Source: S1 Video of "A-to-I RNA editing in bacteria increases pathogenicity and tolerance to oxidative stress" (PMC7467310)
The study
The authors look for A-to-I RNA editing in the rice pathogen Xanthomonas oryzae pv. oryzicola (strain BLS256) and study one editing site in the mRNA of fliC, which encodes the flagellar filament protein. Editing there changes serine 128 to proline.

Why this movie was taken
To compare swimming in two engineered strains. Left panel, labelled WT silent: a synonymous fliC mutation blocks editing at this site (0% editing). Right panel, labelled S128P: the serine-to-proline change is built into the gene, mimicking 100% editing. Live bacteria in a chamber between slide and coverslip were filmed near the coverslip surface by phase contrast microscopy, 40X; there is no fluorescent marker. The flagella are not labelled. Original recordings were 2000 frames at 25 frames per second; whether this 110-frame file keeps that rate is not stated. No clock or scale bar is visible in the frames supplied.

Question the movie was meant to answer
How do cells of the two strains swim, and does their swimming speed differ?

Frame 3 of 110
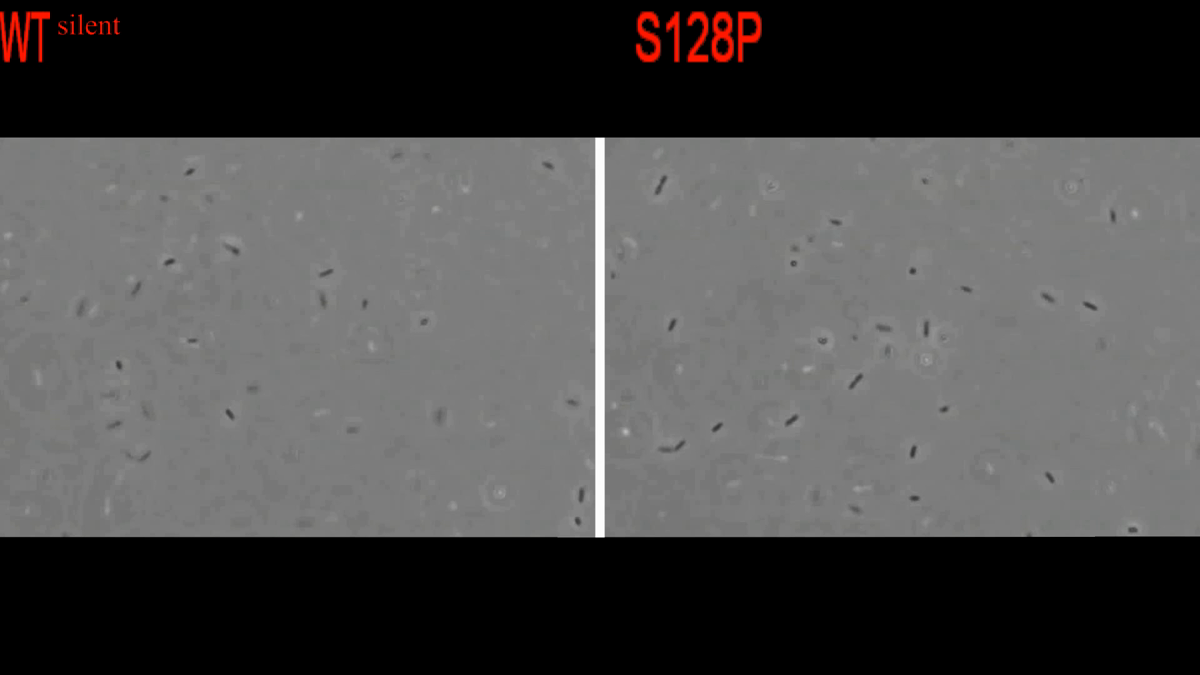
Each dark rod is one Xanthomonas cell, which phase contrast shows because it is optically denser than the medium. In other work, these bacteria swim with a single polar flagellum: an ion-driven motor in the envelope turns a hook and a long helical filament made of thousands of FliC subunits, and its rotation pushes the cell. At this size, drag stops a cell almost at once when thrust fails, so speed follows motor rotation and filament shape. The experiment changes only the filament protein: serine at residue 128 in WT silent, proline in S128P. Proline restricts the backbone, so it could alter subunit packing, helix shape or stiffness, and so thrust; that is a guess, as the flagella are invisible here.

Both strains are now mostly dispersed single cells pointing in many directions, with no common alignment to suggest flow. Crisp rods lie near the focal plane by the coverslip, while faint or ringed ones lie above or below it, and compact dots in S128P are probably rods seen end-on. Each panel has a bent pair, either dividing cells or chance contact. More S128P cells look sharp, but focus or cell density could explain that. One frame cannot separate swimmers from drifting or attached cells, so speed remains open.

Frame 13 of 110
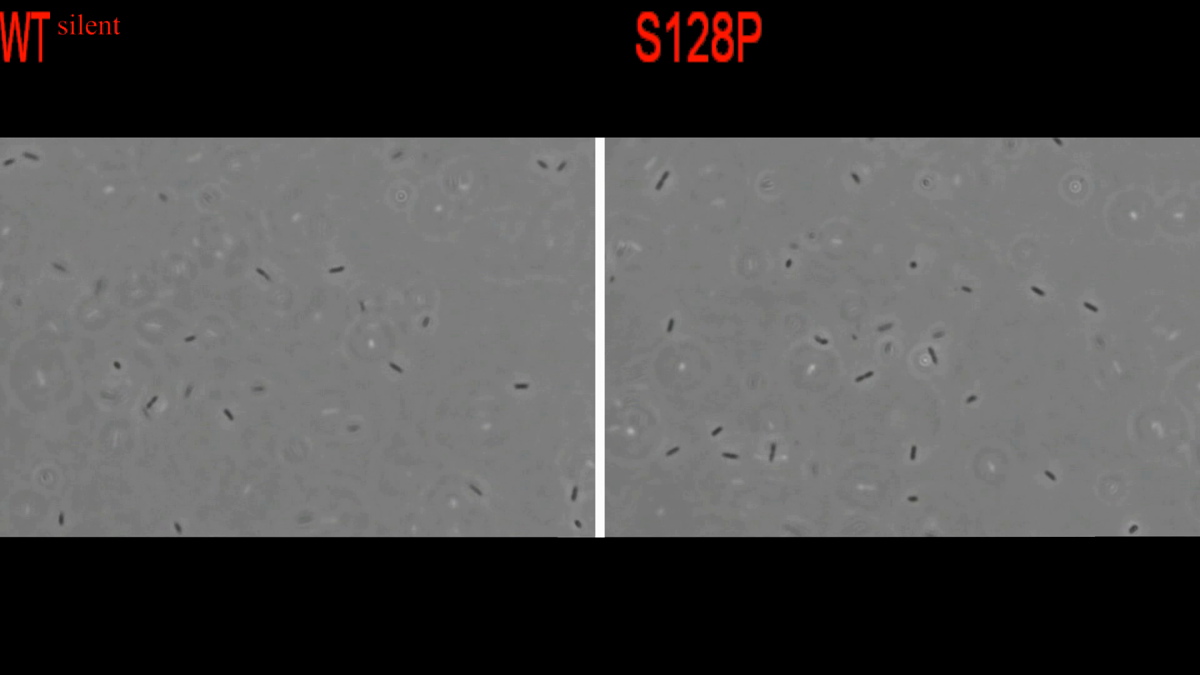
Swimmers in both strains now stand out from cells that stay put, so the S128P filament still gives thrust. In WT silent, one cell near the panel's right edge glides steadily inward and another follows a separate path up and inward; both sharpen, so they are probably approaching the coverslip's focal plane. In S128P, one cell leaves through the top. Neighbours holding position, and movers heading different ways, argue against flow.

Two S128P motors have probably reversed already. One cell advances, blurs, then backs off along its own axis; a short cell lower down swims right, then backs down-left about as fast as it came, its path bending clockwise on the way out and anticlockwise on the way back. A rotating body and flagellum dragging on nearby glass would bend paths, as in other bacteria. Stationary or pivoting rods in both strains are probably stuck to the glass. Both bent pairs have separated, with partners moving independently, which favours crossing paths over division.

The fastest cells cover roughly four to five body lengths in each strain, so no clear speed difference shows yet; a repeated frame makes both panels pause briefly.

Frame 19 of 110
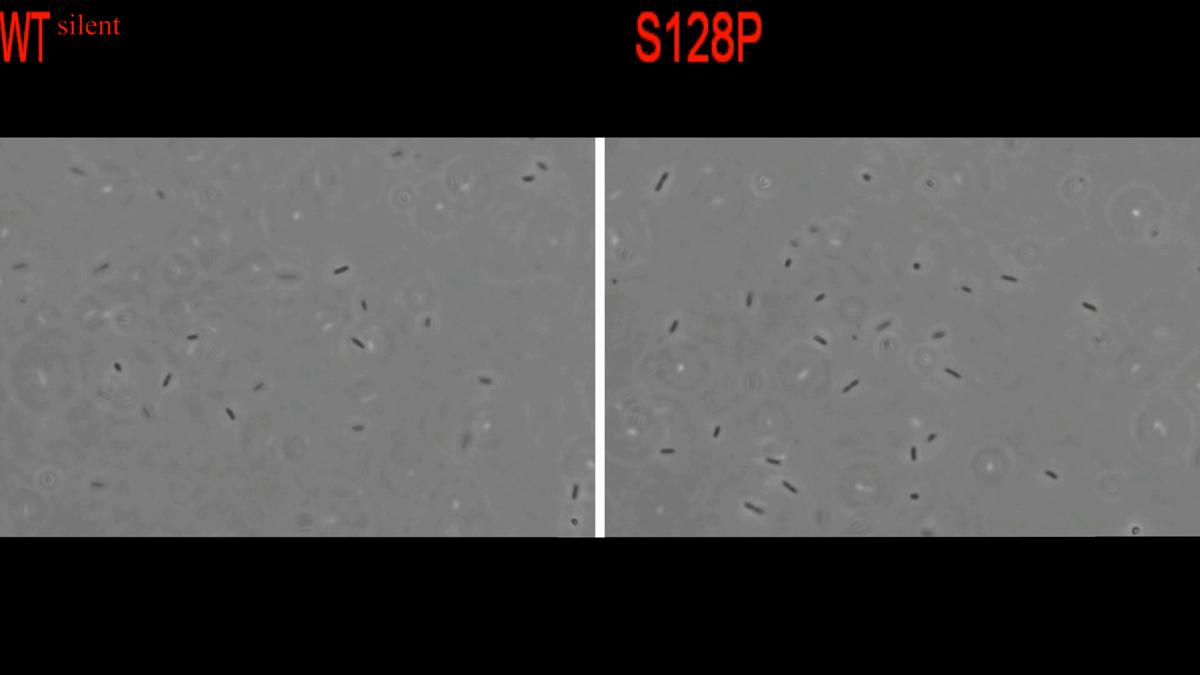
Motors in both strains keep swimmers moving steadily: the clearest movers, a WT silent cell near the panel's upper left corner and an S128P cell heading diagonally down, each cover about three to four body lengths, in step with the earlier pace. With so few tracks, this shows no speed difference.

Swimmers also turn. One WT silent cell near the lower edge bends from upward to rightward, while an S128P cell swings from downward toward diagonal. These bends run in opposite senses, so they do not fit a single wall-induced direction; cells may differ in motor rotation or height above the glass.

Near the top of S128P, one rod moves up and left, then retraces much of its path, probably another motor reversal, though a tight turn is possible. In WT silent, a cell passes a nearly stationary neighbour and keeps going, so contact, if any, did not hold it. Several S128P rods only pivot, probably tethered.

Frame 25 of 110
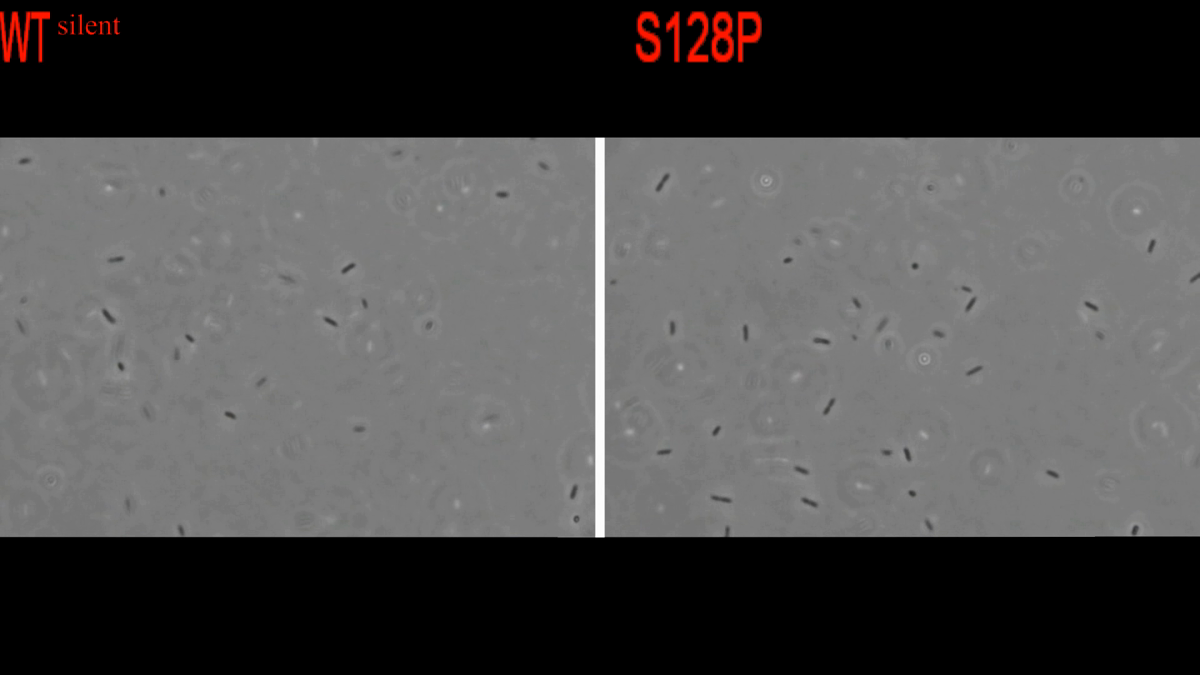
Swimmers in S128P are now bending their paths, and most of those I can follow turn the same way. One heads left and hooks downward past a stationary rod, one swings from down-right to up-right, and another steepens downward, all anticlockwise as viewed. A smaller cell turns clockwise. This revives the wall-drag explanation I played down last time: in other polarly flagellated bacteria, forward swimming near a surface curves with the handedness expected of a rotating helical flagellum, and backward swimming usually curves more (PMC8478464), so the odd cell may be running its motor backward.

A short S128P swimmer also crosses an upright rod and emerges on the far side heading more directly left, leaving the rod tilted. They probably brushed or stirred each other, or passed at slightly different heights; they did not stick.

In WT silent, one cell enters from the left and others move about two body lengths. The longest S128P tracks cover two to three, but the entering WT silent cell keeps a similar pace per frame, so a strain difference remains unproven.

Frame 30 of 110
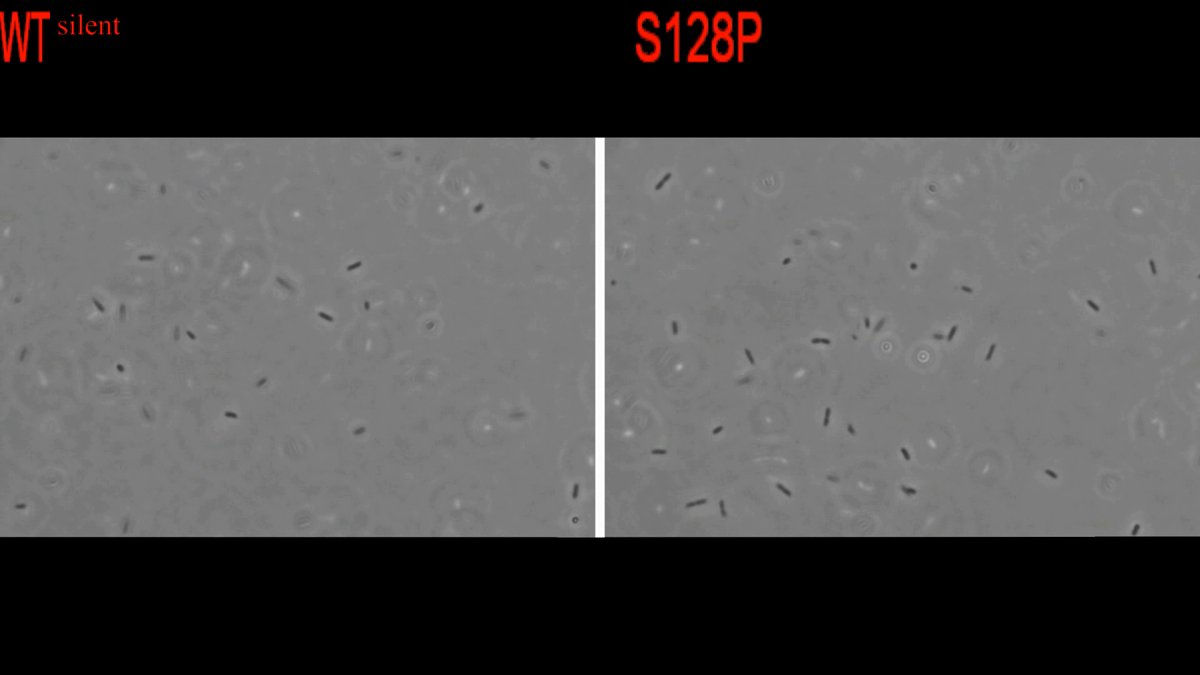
Motors reverse in both strains. In WT silent, a rod near the panel's middle that had swum steadily up-left since the start stops, then backs down-right without swinging round; a tight turn would have rotated it. In S128P, a rod in the lower left that was heading down-right likewise stops and backs up-left.

S128P swimmers keep curving, in both senses. An upright rod heading down tilts toward down-right, the up-right swimmer steepens, and another bends from left to downward, all anticlockwise. The short cell that crossed the upright rod now arcs from left to up-left, clockwise, as do a few others. Opposite curvatures near one glass surface fit some cells pushing and others pulling with the flagellum, though differing heights could contribute.

One S128P swimmer runs up to the end-on cell and overlaps it; the frames cannot yet tell contact from crossing. Another fades as it moves right, probably swimming out of focus. In WT silent, another cell's body swings steeply and back as it moves left, probably wobble.

WT silent's best movers cover about two body lengths, S128P's two to three. Uneven frame-to-frame jumps in both panels are not motor acceleration, and the speed question stays open.

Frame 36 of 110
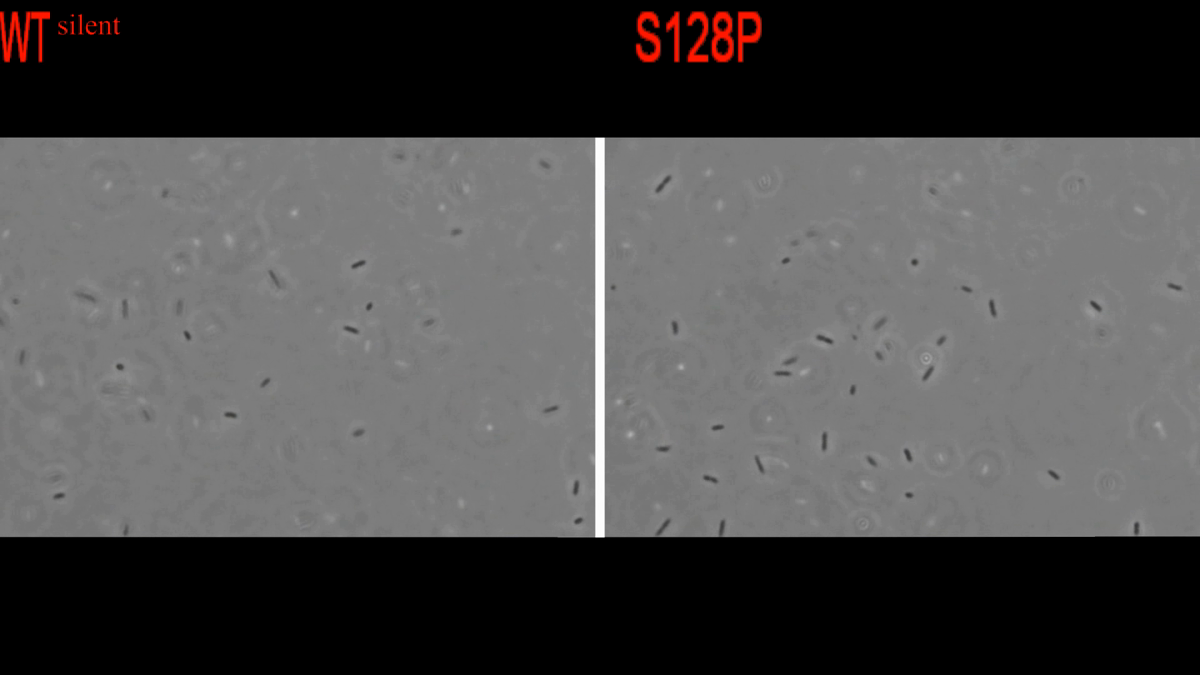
FliC carrying S128P keeps forming working filaments: these swimmers travel, turn and pass through close encounters without sticking. Two meet tip to tip as a V, then separate, one going up-right while its darker partner levels from a steep descent to horizontal. A short rod moving up and an upright one moving down pass side by side, so opposed thrust, not flow, drives them. The swimmer overlapping the end-on cell last time leaves up-left while that cell stays put, so it had not adhered.

Five S128P swimmers turn anticlockwise and at least one clockwise. That mix still fits wall drag with different flagellar rotation directions, though the motors are unseen.

In WT silent, the reversed rod keeps backing down-right, so its motor has switched for good rather than stuttered. A cell near the lower left swims rightward and one near the right edge sharpens as it advances, while others fade, probably leaving the focal plane.

Clear swimmers cover about two body lengths in WT silent and two to two and a half in S128P. The ranges overlap; S128P has more trackable swimmers, but that is not evidence of higher speed.

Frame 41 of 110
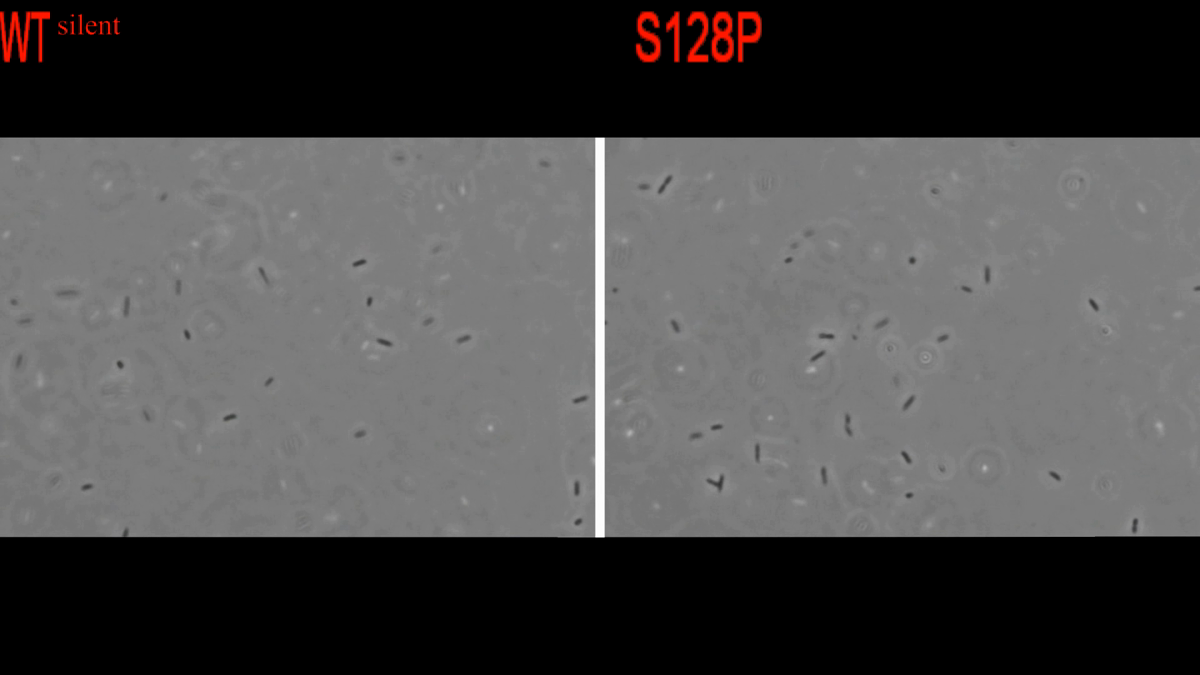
S128P cells keep swimming on working filaments, and thrust now drives some into each other. One swimmer comes up from the lower edge and overlaps a nearly stationary rod, making a bent pair and then a Y. Nearby, a descending cell and one swimming up-left meet end to end. Earlier pairs separated, so these are more likely encounters than divisions, but adhesion can't yet be judged.

The darker partner of the earlier V carries on from horizontal to up-right, having previously descended steeply. This sustained anticlockwise arc fits persistent wall drag better than random reorientation. Another rod turns from up-left to straight up, clockwise, so both senses persist. The V's other partner fades, probably leaving the focal plane.

In WT silent, one swimmer sharpens into focus, probably nearing the coverslip, while others hold nearly straight paths.

Clear swimmers in both strains cover about two body lengths, so these few tracks show no speed difference; the shared frame-to-frame pauses are a timing artefact.

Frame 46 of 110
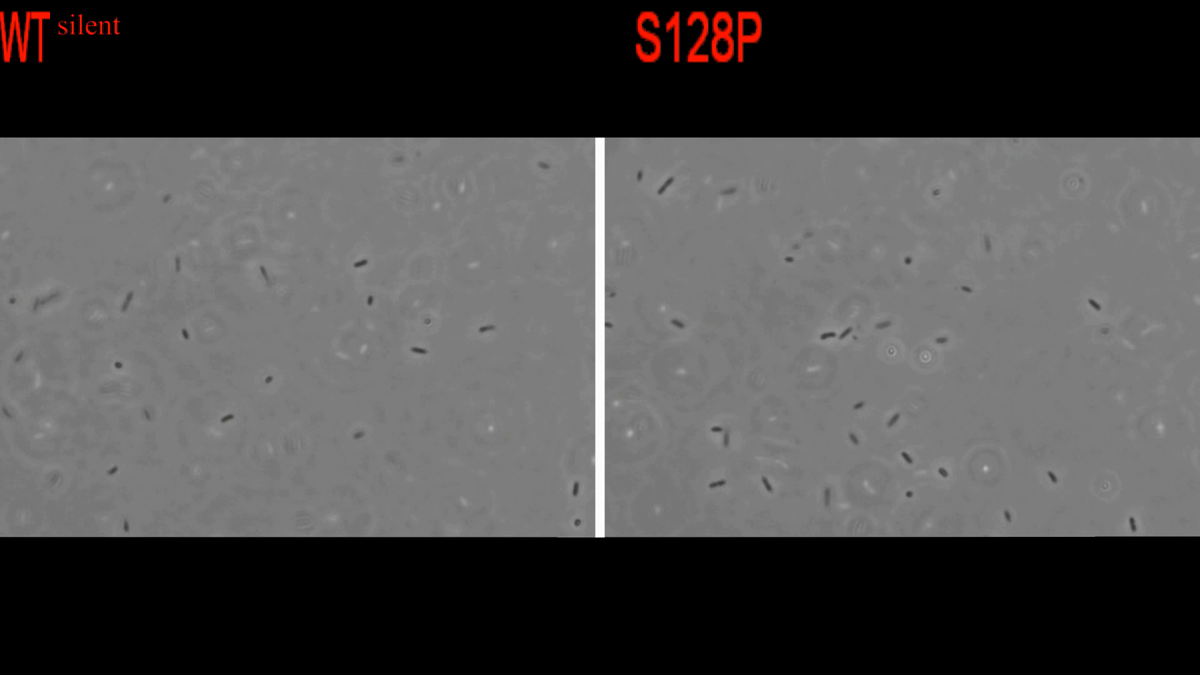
Thrust frees the S128P swimmers from last time's encounters: the Y opens as one cell leaves upward while another rod stays behind, and the end-to-end pair overlaps briefly, then splits into two differently tilted cells. So neither pair was dividing or firmly adhering, although crossing and rebounding look alike here. The V's darker partner continues up-right until it lies end to end with a nearly stationary rod, and the cell leaving the Y reaches another neighbour, making fresh contacts or overlaps.

The S128P rod that had curved clockwise to straight up now backs down, bending anticlockwise toward down-right. It has reversed its motor for the second time, and its curvature flips with it, as expected if nearby glass bends a pushed and a pulled cell in opposite senses.

In WT silent, two blurred cells converge on each other and form a bent pair, so such encounters are not peculiar to S128P. The swimmer near the lower left bends anticlockwise from rightward to up-right, so surface-induced curving probably affects this strain too.

An upright S128P rod fades as it moves upward, probably leaving the focal plane, while a ringed cell nearer the lower edge sharpens.

The clearest swimmers cover about two body lengths in both strains, still too close to call.

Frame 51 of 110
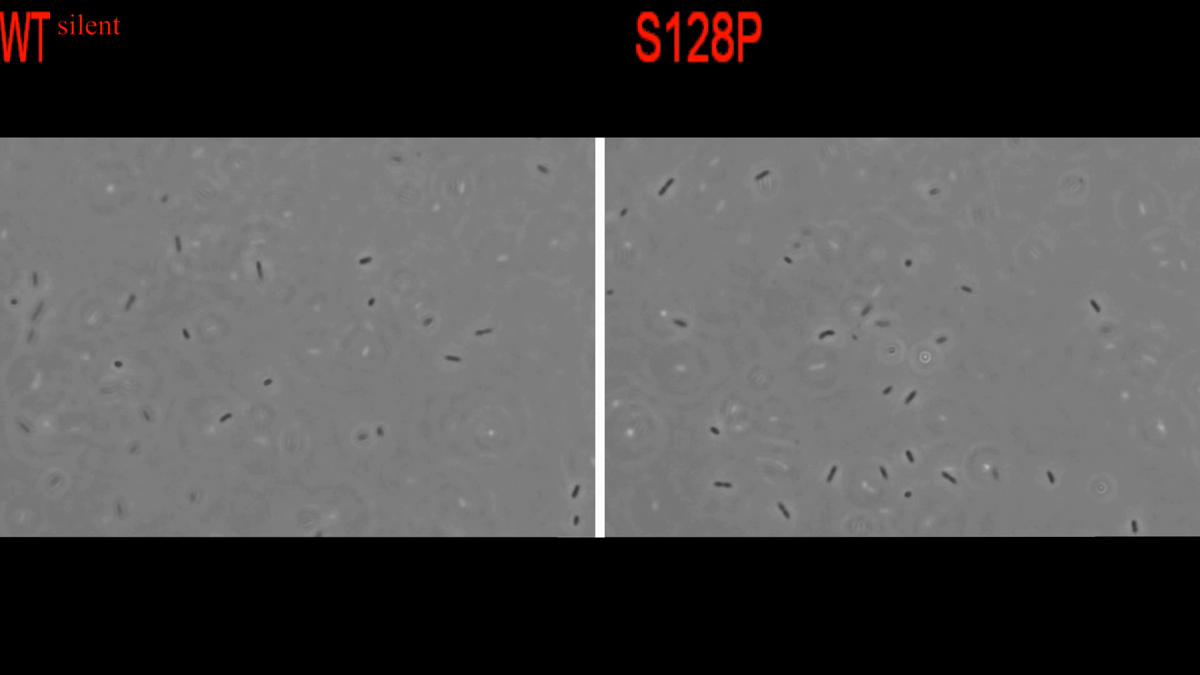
Motors reverse in both strains within this interval. In WT silent, near the middle of that panel's right half, a rod advances less than a body length, tilts, then backs to about where it began. In S128P, a cell heading down-left backs up-right with its axis unchanged, and the upright rod that had descended and blurred near the lower edge sharpens and climbs again. Each leaves roughly along the line it came in on, as a polar motor switching between pushing and pulling would make it.

Thrust again outlasts close encounters in both strains. The darker partner from the S128P V leaves its nearly stationary neighbour and keeps going up-right, slightly blurred. In the L-shaped pair lower down, the upright cell fades away, probably leaving the focal plane, while its partner stays and pivots, perhaps tethered. The blurred WT silent pair also opens, so none of these contacts shows lasting adhesion.

The reversed S128P cell swims up-right beside a shorter neighbour while another cell descends down-right, so flow does not explain their motion. A WT silent end-on cell becomes a short rod, probably tipping toward the coverslip plane.

Clear swimmers cover about two body lengths in WT silent and two to three in S128P, leaving the speed difference unresolved.

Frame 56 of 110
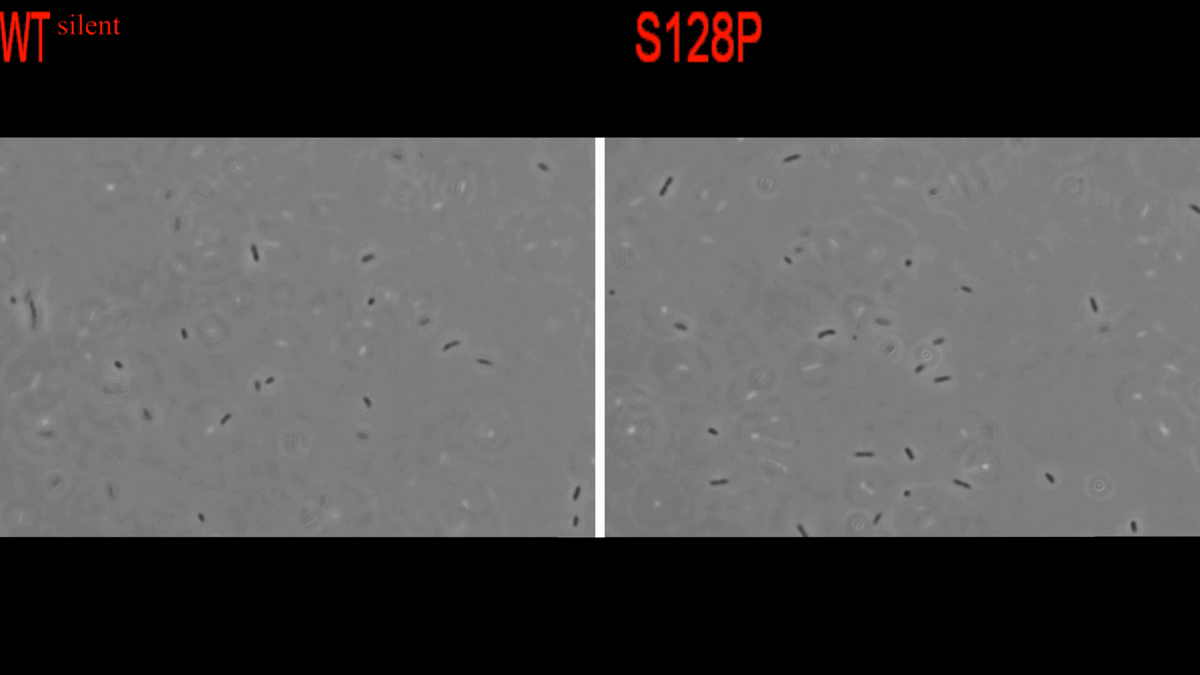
Opposed thrust carries two WT silent cells past each other: near the middle of the panel's right half, one swims left and slightly down while its neighbour swims right, each covering about two body lengths. No current could move neighbours in opposite directions, so each motor must be driving its own cell.

In S128P, at least four swimmers now bend clockwise. One of the pair travelling up-right levels almost to horizontal, as do a cell in the lower half and one near the top, while a descending cell swings from down-right to down-left. Anticlockwise turns dominated earlier, so neither sense belongs to the strain. Wall drag with differing motor directions still fits, though the motors are unseen.

Swimmers also change depth. The V's darker partner fades out, as do two WT silent rods, while another WT silent cell sharpens beside a stationary rod, probably nearing the coverslip. At the left edge of WT silent, blurred cells converge and overlap.

Clear swimmers cover about two body lengths in WT silent and two to three in S128P, so the ranges still overlap.

